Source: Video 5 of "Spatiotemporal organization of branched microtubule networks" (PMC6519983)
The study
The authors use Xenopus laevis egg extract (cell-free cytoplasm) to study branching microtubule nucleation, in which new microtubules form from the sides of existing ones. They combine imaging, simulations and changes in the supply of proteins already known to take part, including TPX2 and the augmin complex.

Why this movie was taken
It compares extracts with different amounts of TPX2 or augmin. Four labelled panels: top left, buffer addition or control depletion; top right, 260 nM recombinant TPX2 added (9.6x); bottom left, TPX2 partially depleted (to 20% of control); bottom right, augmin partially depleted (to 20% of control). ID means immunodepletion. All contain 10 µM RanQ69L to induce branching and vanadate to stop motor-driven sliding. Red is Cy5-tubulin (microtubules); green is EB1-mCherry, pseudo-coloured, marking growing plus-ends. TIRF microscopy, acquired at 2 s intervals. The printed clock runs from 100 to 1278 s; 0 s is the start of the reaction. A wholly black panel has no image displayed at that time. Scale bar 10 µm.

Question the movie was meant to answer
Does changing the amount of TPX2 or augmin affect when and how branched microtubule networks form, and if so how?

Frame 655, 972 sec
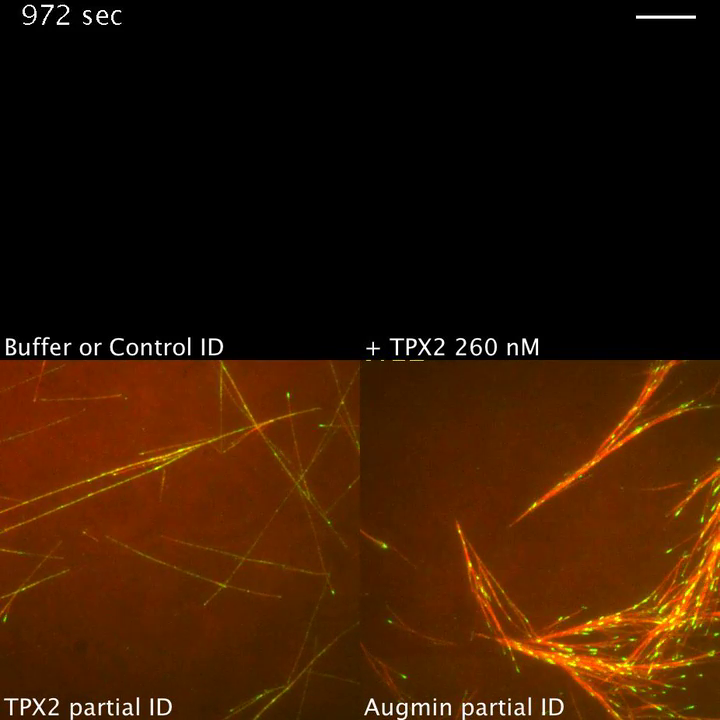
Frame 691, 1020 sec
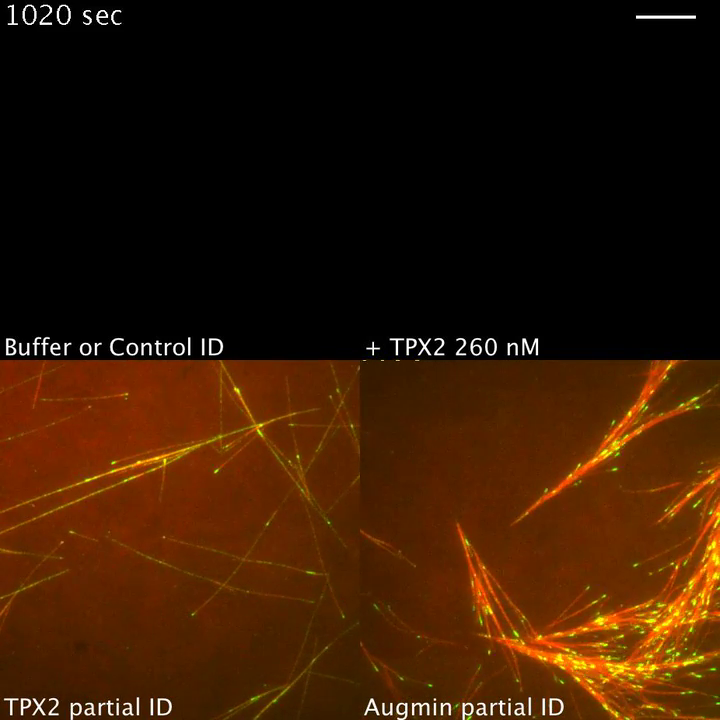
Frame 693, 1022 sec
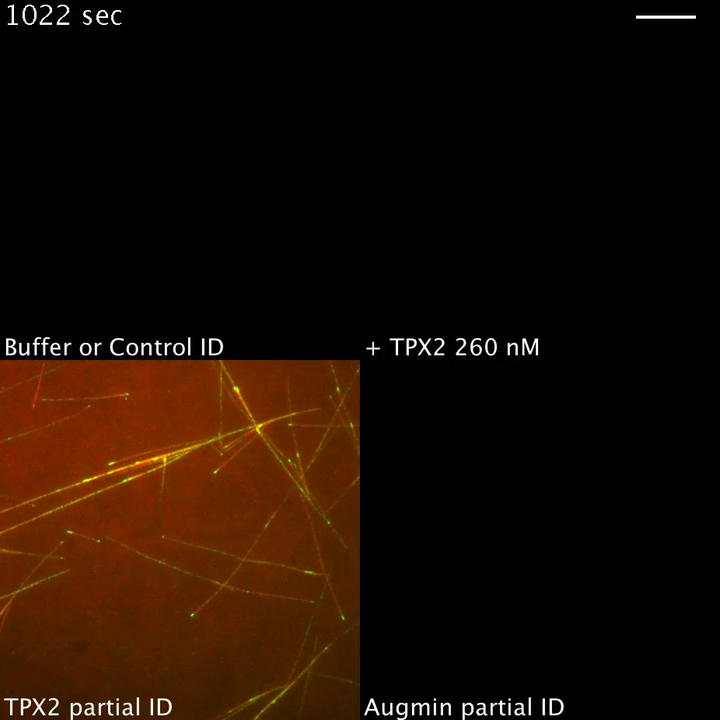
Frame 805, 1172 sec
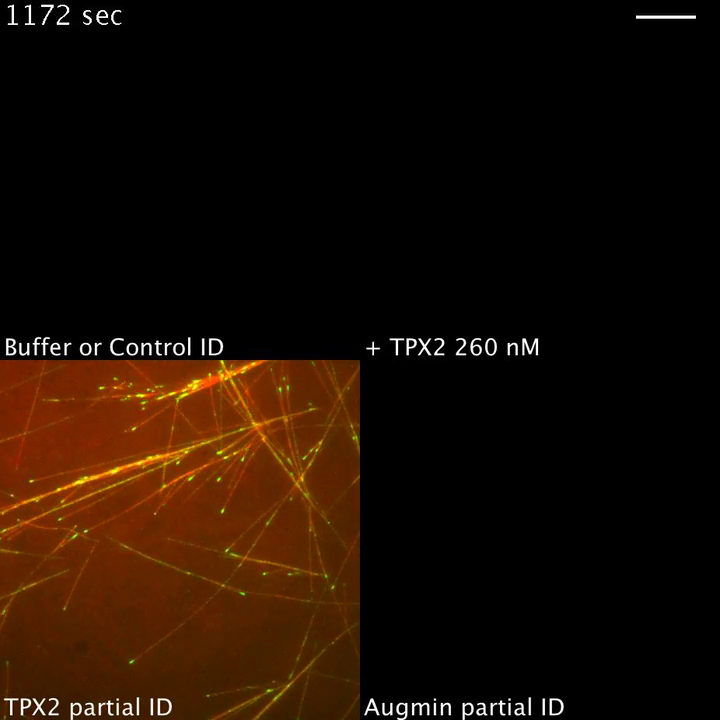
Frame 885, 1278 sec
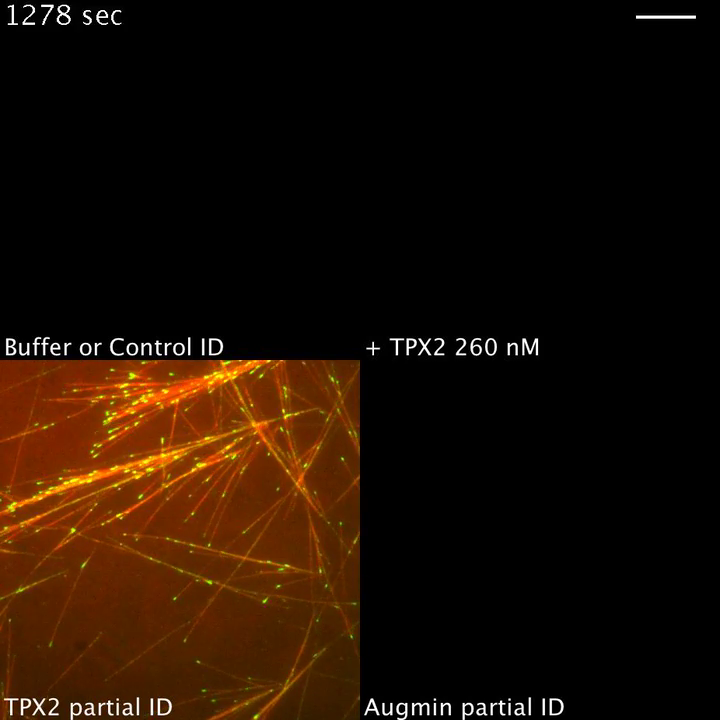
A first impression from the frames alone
Several systems of different ages intensify branching in one late window, while some older filaments remain sparse. Seen: between about 1020 and 1278 s EB1 comets multiply on the long pair, at the crossing, in the upper fan and in the lower network. A lone microtubule gains a separate arm by 1252-1278 s (note 18). Yet the corner filament visible since 190 s and filaments near the left edge since about 500 s show no comparable burst when visible. Inference: lattice age alone does not predict branching. A field-wide change (TPX2 release, phosphorylation state, falling competition) or variable seeding per filament could contribute. Exponential growth also looks sudden.

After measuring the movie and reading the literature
Late branching surge, mostly but not surely self-amplification
In one extract with little TPX2, branching surges late in most of the field, much of it because there is more microtubule to branch from, but whether the branching rate itself also rises depends on how microtubule length is measured, and one of seven traced filaments never branched.

Branching makes microtubules from microtubules, so a network looks quiet and then explodes. The question is whether the late surge in the TPX2-depleted panel is more than that, and whether some older filaments are left out.

What went against the simple answer comes first. A constant-rate simulation with field edges, matched to the count at 1010 s, reaches about 118 tips at 1265 s against about 150 seen without the upper fan. Its late-to-early growth ratio is 1.06 against 1.86, and only 2% of 40 runs reach that. Births per traced line length also rise 1.7-fold over the field, and about 3-fold in the sparse lower area for long tracks (9, 21 and 30 births in successive windows). Four of 7 traced filaments gained more tips than expected late.

Two other measures favour ordinary self-amplification. Births per lattice inferred from tip number are flat across 1020 s, and births per tubulin signal are flat in the dense area. Each measure has a known bias: bundles hide traced length, tubulin saturates, and the inferred lattice depends on the tracker. I therefore cannot say that the branching rate is unchanged. Self-amplification must contribute, because the lattice grows several-fold, but whether it suffices is open; I put that at about 60%.

The surge itself is real: moving tips rise from 40 to 198 between 1010 and about 1270 s, in the long pair, crossing, lower network, lone filaments and upper fan, without a frame jump or background shift. It is one field. The upper fan grows in from outside, and founders beyond the frame are missing from the simulation.

The claim about old sparse filaments is partly right. Left190 stays slow, but leftlow increases late. The corner filament alone, 1 of 7, shows no new tip over about 13 um for about 1,090 s although it stays visible. None of 40 simulated corner lineages stayed bare at any of three strengths. It was chosen afterwards, its ends reach the frame edge, and its polarity and age are unknown. Lattice age alone may therefore not decide branching, but this does not establish it.

The paper already reports exponential growth with scattered onset and delay at low TPX2, and long bare microtubules after full TPX2 depletion. I did not see it report a late surge or a bare filament at partial depletion. PMC6959270 proposes all-or-none TPX2 action near a threshold; linking that here is inference.

No TPX2 signal was imaged in this panel, and no staggered RanQ69L addition exists, so the cause is untested. Many isolated filaments at 20% TPX2 would settle both points.

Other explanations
1. An extra late increase in branching rate across much of the field: about 25%. For: measures (a) and (b) above; 4 of 7 traced filaments exceed expectation late. Against: flat by two measures; corner and left190 do not respond. Cause (TPX2 release, phosphorylation, competition) untested.

2. Local spread of branching factors or unseen founders from dense neighbours: about 10%. For: upper fan enters from outside, responders lie at centre and right. Not tested.

3. Filament differences in competence, compatible with the others: about 35%. For: 1 of 7 filaments bare; 0 of 40 simulated corner lineages unbranched at each of three strengths; Poisson P about 0.003 at the long-track field-average rate. Against: 6 of 7 branch or carry comets, the case was picked afterwards, its ends reach the frame edge, polarity and age unknown, simulation assumed polarity. A weaker simulated strength, too weak for the field counts, leaves it bare in 12-48% of runs.

4. Artefact: about 5%. Focus and splicing excluded by steady background. Bleaching makes old single filaments faint; red saturates late, biasing the tubulin normaliser; tracks break (median 37 s).

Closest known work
PMC6519983 (source, opened in passages) is nearest: same panel's condition, autocatalytic exponential growth, delay at low TPX2. Left as new: a possible late upturn beyond constant-rate growth (1 panel) and a bare filament (1 of 7).
PMC6959270 (opened in passages): whole-field EB1 counts with a lag then linear rise, and an all-or-none proposal near 50 nM TPX2; I saw no filament-by-filament comparison.
PMC5814149 and PMC5207775 (abstracts only): autocatalytic nucleation in spindles and asters.

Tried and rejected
My first version said the per-length rate is flat and autocatalysis about 85% likely. An independent length measure and a simulation with edges went against that, so it is withdrawn.
The threshold count includes stationary speckle; replaced by moving comets and tracks. The first loneA line missed the curved filament and was redrawn. A simulation without edges was too permissive: it showed only that timing scatters. Births over lattice length times age show no late step, but rest on the comet integral. Traced length undercounts bundles visibly at 1250 s and includes fragments of the panel label. Positive controls: the tracker finds the leftmid founder near the corner and comets on left190 and leftlow. Video 8 shows TPX2 on the older half first (13 to 60 by 380 s, distal half about 11) but cannot test filament differences.

